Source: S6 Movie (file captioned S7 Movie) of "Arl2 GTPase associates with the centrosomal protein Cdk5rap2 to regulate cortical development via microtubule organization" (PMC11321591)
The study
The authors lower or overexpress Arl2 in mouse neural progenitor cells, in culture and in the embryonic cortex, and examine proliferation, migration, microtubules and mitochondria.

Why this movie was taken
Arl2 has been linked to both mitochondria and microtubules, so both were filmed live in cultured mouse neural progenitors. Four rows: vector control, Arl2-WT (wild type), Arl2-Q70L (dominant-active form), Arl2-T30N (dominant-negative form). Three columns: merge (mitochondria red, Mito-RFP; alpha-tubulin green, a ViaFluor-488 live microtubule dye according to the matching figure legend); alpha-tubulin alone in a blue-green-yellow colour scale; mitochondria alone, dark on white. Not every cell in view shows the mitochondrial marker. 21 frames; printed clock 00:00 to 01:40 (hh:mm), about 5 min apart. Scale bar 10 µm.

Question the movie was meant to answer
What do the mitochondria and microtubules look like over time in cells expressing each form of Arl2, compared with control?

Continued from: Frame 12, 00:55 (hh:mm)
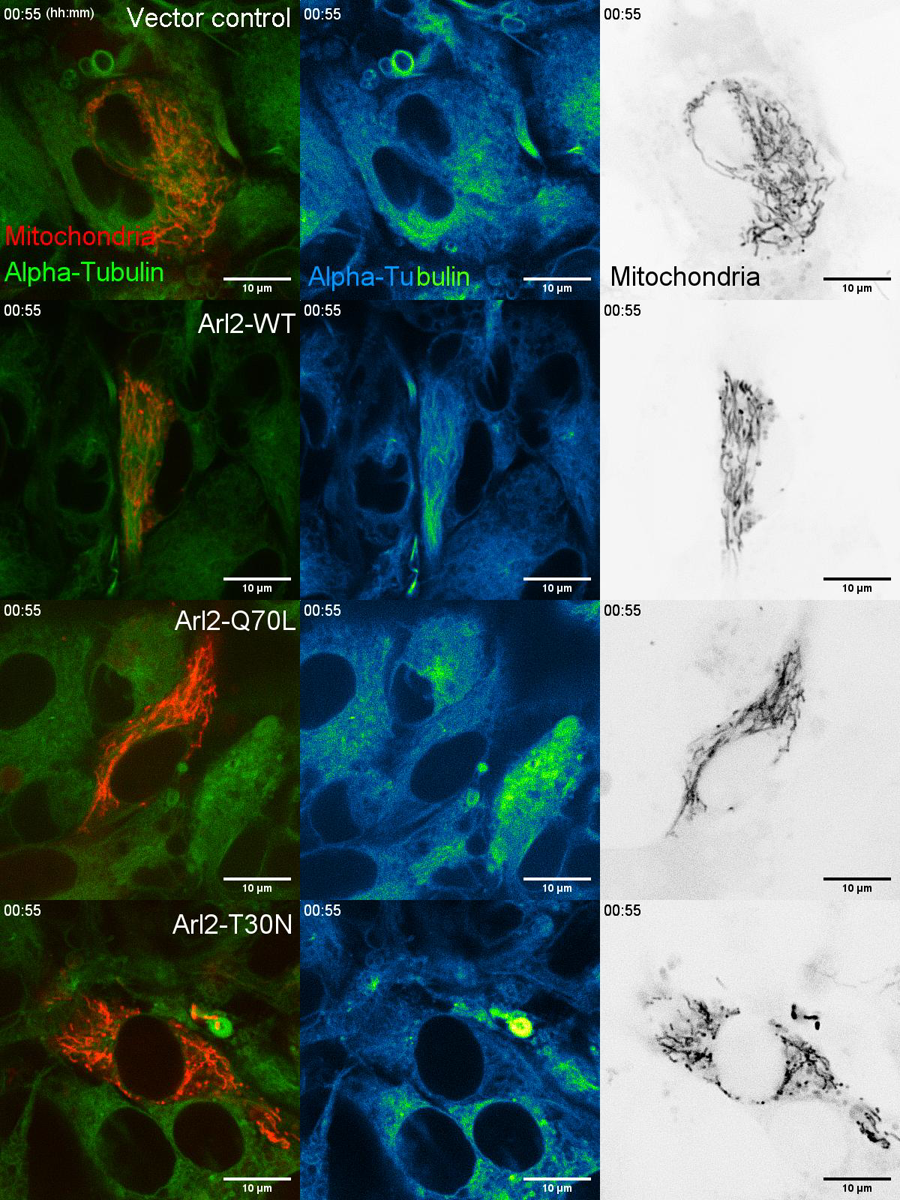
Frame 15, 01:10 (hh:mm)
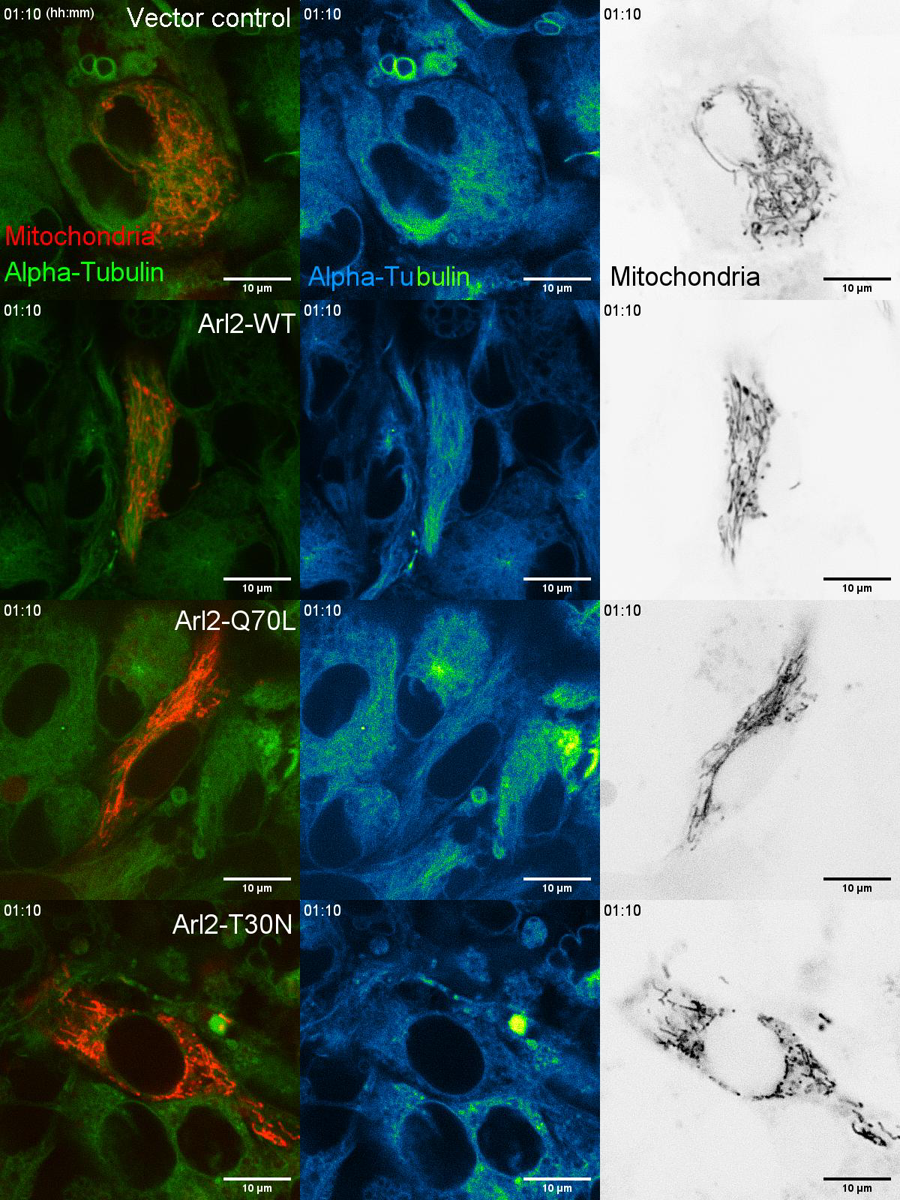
Mitochondria stay along each cell's long axis, but outlying ones come and go, most clearly in the Q70L cell. There, the branch on the nucleus's opposite flank shortens by 01:00 and is largely gone by 01:05, through retraction or loss of focus. Meanwhile mitochondria again reach toward the narrow end, so the band is about 35 µm long at 01:10. An unmarked neighbour shows microtubules radiating from a bright, centrosome-like focus, so the dye can reveal organised arrays here; the Q70L cell shows only faint parallel streaks.

In the Arl2-WT cell, the nucleus stops advancing and tubules become wavier but still follow the bundle. A short mitochondrion is again clear at the nucleus's far rim at 01:10, and the round cluster near its leading pole is much smaller, as if the nucleus now fills that space. The process still extends about 8 µm beyond the nucleus.

The T30N mitochondria include longer strands on one side of the nucleus, and a thin chain now crosses much of the gap toward the process, again arguing against progressive fragmentation.

The control keeps its curved mesh and nuclear-rim strand. Its lower nucleus is less deeply indented but still notched at 01:10.

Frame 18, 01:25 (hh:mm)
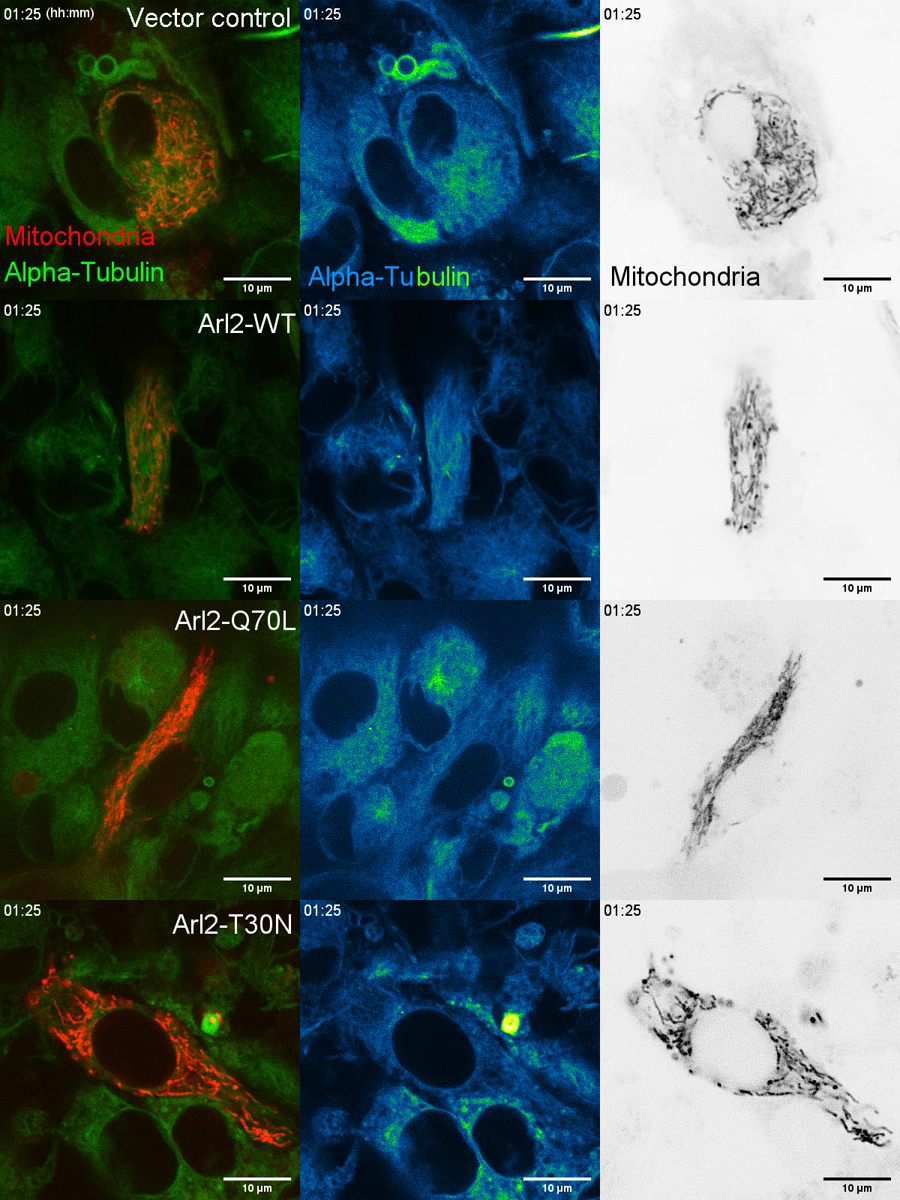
The Arl2-WT cell's process shortens to a blunt end: microtubules and mitochondria, which reached about 8 µm beyond the nucleus at 01:10, end about 3 µm beyond it at 01:25. Because both withdraw together and steadily at this end only, retraction is a good explanation, but neighbours change outline too, so a shifted optical section remains possible. The short, bright tubulin focus seen in its bundle since the start stays beside the nucleus, possibly a centrosome.

The T30N network becomes more continuous. By 01:25 longer, curved mitochondria fill much of the gap between nucleus and process, arguing further against progressive fragmentation. Fusion or transport along microtubules could do this, but its tubulin remains too diffuse to show tracks.

In the Q70L cell, the loose mitochondria at the broad end draw in, and the part beside the nucleus thickens, leaving one straight, tight band parallel to the faint tubulin streaks.

The control's mitochondria gather into a rounder, more compact mass, their far edge pulling in by about 2 µm, and the nuclear-rim strand breaks into short pieces by 01:25, through fission or focus. A clear border now separates the nuclei, so the lower one may belong to an unmarked neighbour.

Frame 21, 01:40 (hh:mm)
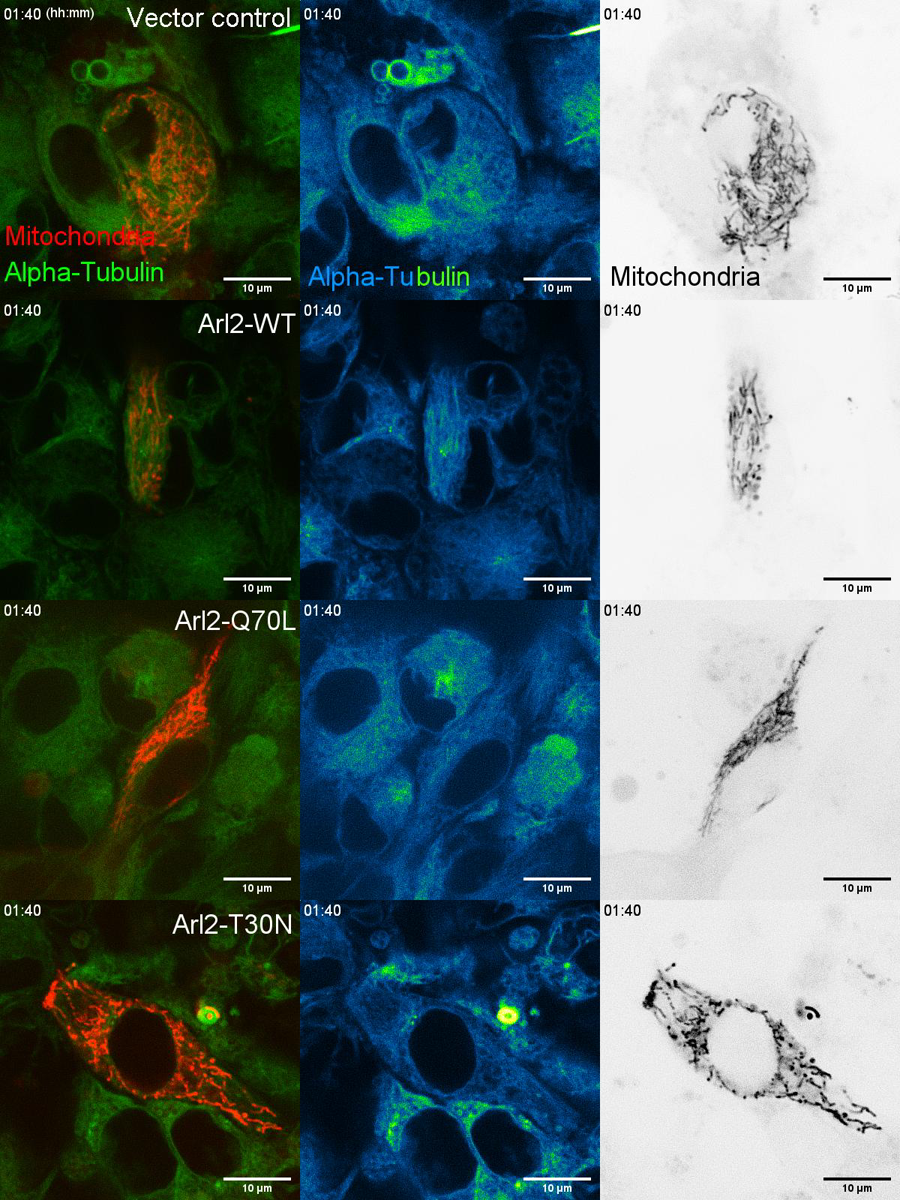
Mitochondria end the movie still remodelling along the axes they started with. The Arl2-WT process keeps shortening, so that by 01:40 its microtubules and mitochondria end about level with the nucleus. This steady one-sided shortening favours retraction, while the mitochondria, now sparser but still parallel to the microtubules, may also be thinning out of the optical section. The bright tubulin focus persists beside the nucleus, strengthening the centrosome reading.

In the Q70L cell mitochondria bunch beside the nucleus and thin out from one tapered end, while by 01:40 a thin strand extends into the opposite end, which was broad earlier. From 01:30 a short mitochondrion is again clear on the nucleus's far flank, further evidence of a wider cell with few mitochondria on that side.

The control's compact mass loosens again into longer, curved tubules that reach about 4 µm farther from the nucleus, which looks notched, by deformation or focus. The border persists, so the second nucleus and the adjoining tubulin-rich patch probably belong to an unmarked neighbour.

The T30N mitochondria clump at the end away from the process, and rim beads and short rods remain among longer strands. The gap toward the process stays bridged, so its greater continuity lasts. One cell per condition cannot establish Arl2's effect.

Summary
Microtubules in neural progenitors serve as tracks and scaffold for mitochondria, while transport, fusion and fission in general keep reshaping the network. Here individual tubules changed between five-minute frames, and outer mitochondria repeatedly withdrew and returned, but each cell kept its main axis.

The control's long peripheral strands at 00:00 drew into a compact tangle by 00:25, opened into a mesh, gathered into a round mass by 01:25 and loosened again. Arl2-WT mitochondria stayed parallel to a microtubule bundle. Its nucleus shifted toward the process, about 9 µm in view by 00:55, and from 01:10 to 01:40 the process shortened to the level of the nucleus, by retraction or a shifted optical section. The Q70L band, along one side of the nucleus, shortened from about 40 to 30 µm by 00:25, partly re-extended by 01:10 and bunched by 01:40, with a thin strand at one end. T30N mitochondria included rods and beads throughout; longer strands bridged the gap to the process from about 01:20 to the end. Its dimming at 00:10-00:25 and 00:35 was lost light, because both channels and the neighbours faded and the cell returned intact.

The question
Partly. The movie shows mitochondrial form in all four cells. Control mitochondria form a dense, curved network (00:00, 01:10), Arl2-WT ones follow the bundle (00:00, 00:40, 01:10), Q70L ones form a long band (00:00, 01:10), and T30N ones look more beaded (00:00, 00:40). However, the lengths of visible pieces overlap between control and T30N, and T30N shows no progressive fragmentation. In HeLa cells T30N fragments mitochondria and Q70L does not [PMC4050054]; one cell here can neither confirm nor refute that.

Microtubules are answered poorly. Strands resolve in Arl2-WT (01:10), but Q70L shows only faint streaks, and T30N and control are mostly diffuse. Q70L and T30N tubulin is weaker than in their brightest neighbours. That fits the thinning reported with both mutants, strongest with Q70L [PMC4050054], but thickness, dye uptake or focus could explain it. One cell per condition, differing in shape, cannot establish an effect of Arl2.

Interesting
1. Q70L mitochondria stay mostly on one side of the nucleus; those opposite are few and short-lived (00:00, 00:30, 00:50-01:00, 01:30-01:40). This could mean polarised transport, or simply more cytoplasm on that side. Confidence is moderate for the asymmetry, low for an Arl2 cause. Test with z-stacks, a membrane marker and many shape-matched cells.

2. A short, bright tubulin focus sits in the Arl2-WT bundle from 00:00 to 01:40, and the nucleus passes it as it moves toward the process by 00:55. It could be a centrosome or a cilium base organising those microtubules, or overlapping filaments. Confidence is high that it persists, moderate for true nuclear movement, low for its identity. Test with centrosome and cilium markers, z-stacks, and EB3 comets or regrowth after cold treatment.

3. T30N mitochondrial beads line the nuclear rim in every assessable frame. They could be divided mitochondria held near the nucleus, or tubules cut by the optical section. Confidence is high that the dots recur, low for their cause. Test with fast 3D imaging, photoactivated mitochondrial markers to measure fusion, and rescue with wild-type Arl2.

